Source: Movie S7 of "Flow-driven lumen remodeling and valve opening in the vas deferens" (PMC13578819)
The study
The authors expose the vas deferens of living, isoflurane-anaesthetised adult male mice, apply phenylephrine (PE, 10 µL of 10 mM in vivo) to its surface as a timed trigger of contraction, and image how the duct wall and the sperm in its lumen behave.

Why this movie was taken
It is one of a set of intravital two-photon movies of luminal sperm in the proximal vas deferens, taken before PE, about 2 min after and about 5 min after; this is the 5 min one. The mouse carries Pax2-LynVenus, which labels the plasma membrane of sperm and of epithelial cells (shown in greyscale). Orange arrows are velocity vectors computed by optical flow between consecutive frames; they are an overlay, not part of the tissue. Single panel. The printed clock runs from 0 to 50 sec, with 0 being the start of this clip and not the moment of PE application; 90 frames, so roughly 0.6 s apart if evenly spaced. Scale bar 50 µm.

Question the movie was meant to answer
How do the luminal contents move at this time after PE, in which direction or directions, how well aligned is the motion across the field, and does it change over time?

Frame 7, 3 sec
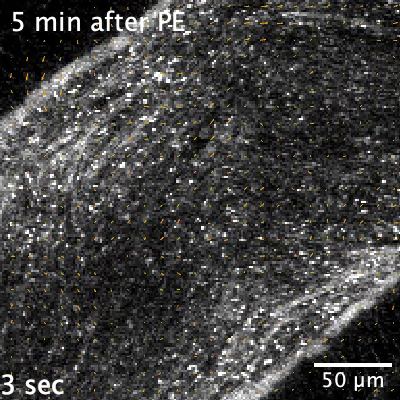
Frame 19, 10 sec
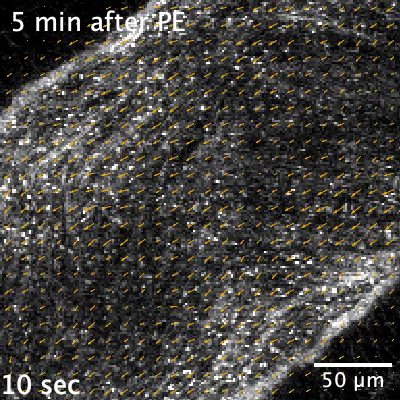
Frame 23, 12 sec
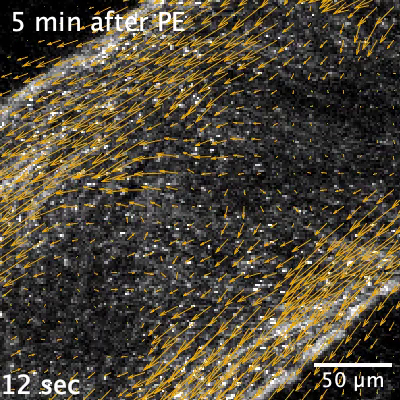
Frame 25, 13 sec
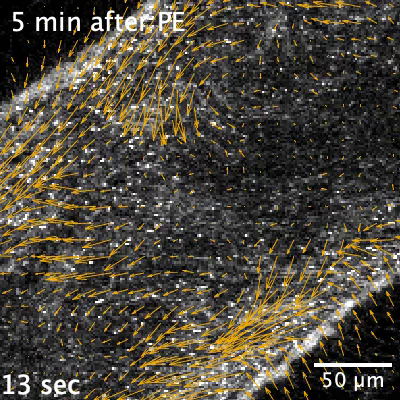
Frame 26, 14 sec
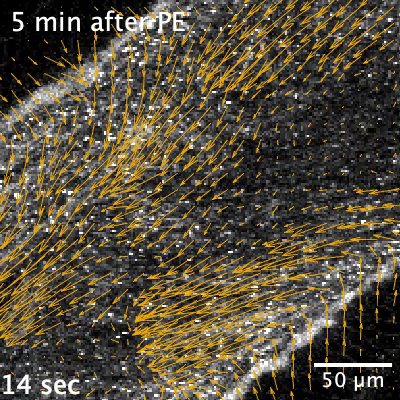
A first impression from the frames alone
Each oscillation leaves the sperm about 50 µm further along in the slow backflow direction. Recognisable texture at successive rests lies further along in the backflow direction while the borders are back in place (about 35-50 µm after cycle one and about 50 µm after cycle two, from the notes). Summed movement gives a similar excess, about 165 µm forward against 215 µm back. Net movement therefore follows the slower, longer phase and not the fast surge. The notes report the same direction in the image for sustained flow at two minutes. Inference: the late response may be a ratchet that continues weaker one-way transport, in which case the conspicuous surge may be the retrograde stroke.

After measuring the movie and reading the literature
Sloshing sperm creep forward with every cycle
In one movie of a mouse vas deferens five minutes after a contracting drug, sperm slosh back and forth about every 20 seconds, and both complete cycles leave the visible sperm layer about 36-47 µm further along, in the same image direction as the strong flow in the two-minute movie.

Three things this movie cannot test come first: transport in three dimensions, repetition in other animals, and which end of the duct is which. The paper's Figure 2, for this experiment, could not be opened.

What is seen: five minutes after phenylephrine the sperm mass swings back and forth and does not return to where it began, in 2 of 2 complete cycles. Averaging each pause and searching for the same texture at the next, 37 of 60 patches agree on 56 px (36 µm) up-right after the first cycle and 29 of 60 on 73 px (47 µm) after the second; scrambled controls reach at most 12 of 60. The patches overlap. Among non-overlapping tiles 10 of 18 agree for the first cycle but only 5 of 18 for the second, and first-to-third matching does not beat the controls. Summed frame steps give the same sign but other sizes, 65 and 50 µm. So the sign is firmer than the size. The better-textured lower wall is back within about 6 px, though its outermost strip was uninformative for one pair. During the up-right phase that border is still and speed rises with depth, as luminal flow should.

The first reader's picture of the strokes needs correcting. Down-left peaks at 70-79 µm/s and up-right at 53-63 µm/s. The up-right stroke is not a slow passive return: it switches on within about three frames while the duct narrows by 7-10%, and fades as width recovers. At the down-left onset the wall moves too.

What is inferred: the 2 min movie flows up-right in 65 of 65 steps, its outline overlaps this one, and the paper calls that flow proximal to distal. The net step is then probably antegrade, and each cycle may replay in miniature the retrograde-then-antegrade order reported for the first seconds. Cause and mechanism are untested.

Net creep is about 2 µm/s, an eighth of the 2 min flow (16 µm/s) and about three times a drift in the same direction before the drug (0.6-0.8 µm/s, 6 of 7 patches). Residual flow added to a symmetric swing would do as well as a ratchet, and return flow in another plane is not excluded.

The paper reports the oscillation and says net position "remained limited", without size or sign in the text. The nearest work opened describes pendular flow with rare net transport in rat epididymis. What is left as new is a measured per-cycle step in one vas deferens movie. A photoconverted patch followed in 3D, in a duct with marked ends, would decide.

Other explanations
1. Whole-duct or stage drift: lower wall back within 6 px, upper within 10 px on weaker matches, against 56-73 px in the lumen; the outermost lower strip was uninformative for rest 2 to 3. 0.05.
2. Chance match of repetitive texture: nulls at most 12 of 60 against 37 and 29, but overlapping patches; 10 of 18 and 5 of 18 non-overlapping tiles; rest 1 to 3 at null level. 0.05.
3. Out-of-plane recirculation with little net volume: one plane, cannot be tested here. 0.35.
4. Decaying 2 min flow or pre-PE drift added to a symmetric oscillation: S6 averages about 16 µm/s and is down to 4 px/frame at its end; S5 drifts the same way. The direct match rises between cycles (36 to 47 µm) but the sums fall (65 to 50 µm), so the trend does not decide. 0.35; this concerns the source of the same net movement and overlaps with the best explanation.
5. A fast active surge with passive slow backflow: the "backflow" starts abruptly during local narrowing in 2 of 2 cycles. Contraction elsewhere in the duct was not imaged. 0.15.

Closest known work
Nearest: PMC3963912 (opened by search passages), rat epididymal duct ex vivo. Most segments show pendular, bidirectional flow driven by contraction; net transport is rare and is accelerated by noradrenaline; it cites earlier reports of reflux and net translocation. Same kind of behaviour. Different: organ, ex vivo, no measured displacement per cycle in the passages read.
PMC13578819 (source, opened): same movie; reports the oscillation and "limited" net position; does not size or orient the net step in the text read.
PMC3765674 (opened): abstract; regular epididymal contractions move sperm; no net step.
PMC3749770 (opened by search passages): vas deferens review; contractions propel sperm to the urethra; no per-cycle displacement in those passages.
Refs 12 and 13 of the source (tracers in rat and dog vas) were not found in the searches.
Left as new: a per-cycle net step, with size and image direction, in the vas deferens of a living mouse, in one movie.

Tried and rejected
Single-patch frame-to-frame tracking fails at peak speed; pooled band tracking replaced it after a first version returned nothing. Per-frame wall tracking through the surge is unreliable, with jumps to false peaks, so no wall excursion size is claimed. Thin-band rest matching in rotated coordinates was too noisy near the lower side and for rest 2 to 3. Direct rest 1 to rest 3 matching failed to beat null. Whole-duct drift and chance matching were tested and judged unlikely. Not run: a dedicated non-overlapping-tile test with its own null, and wall-texture registration of S6 to S7.

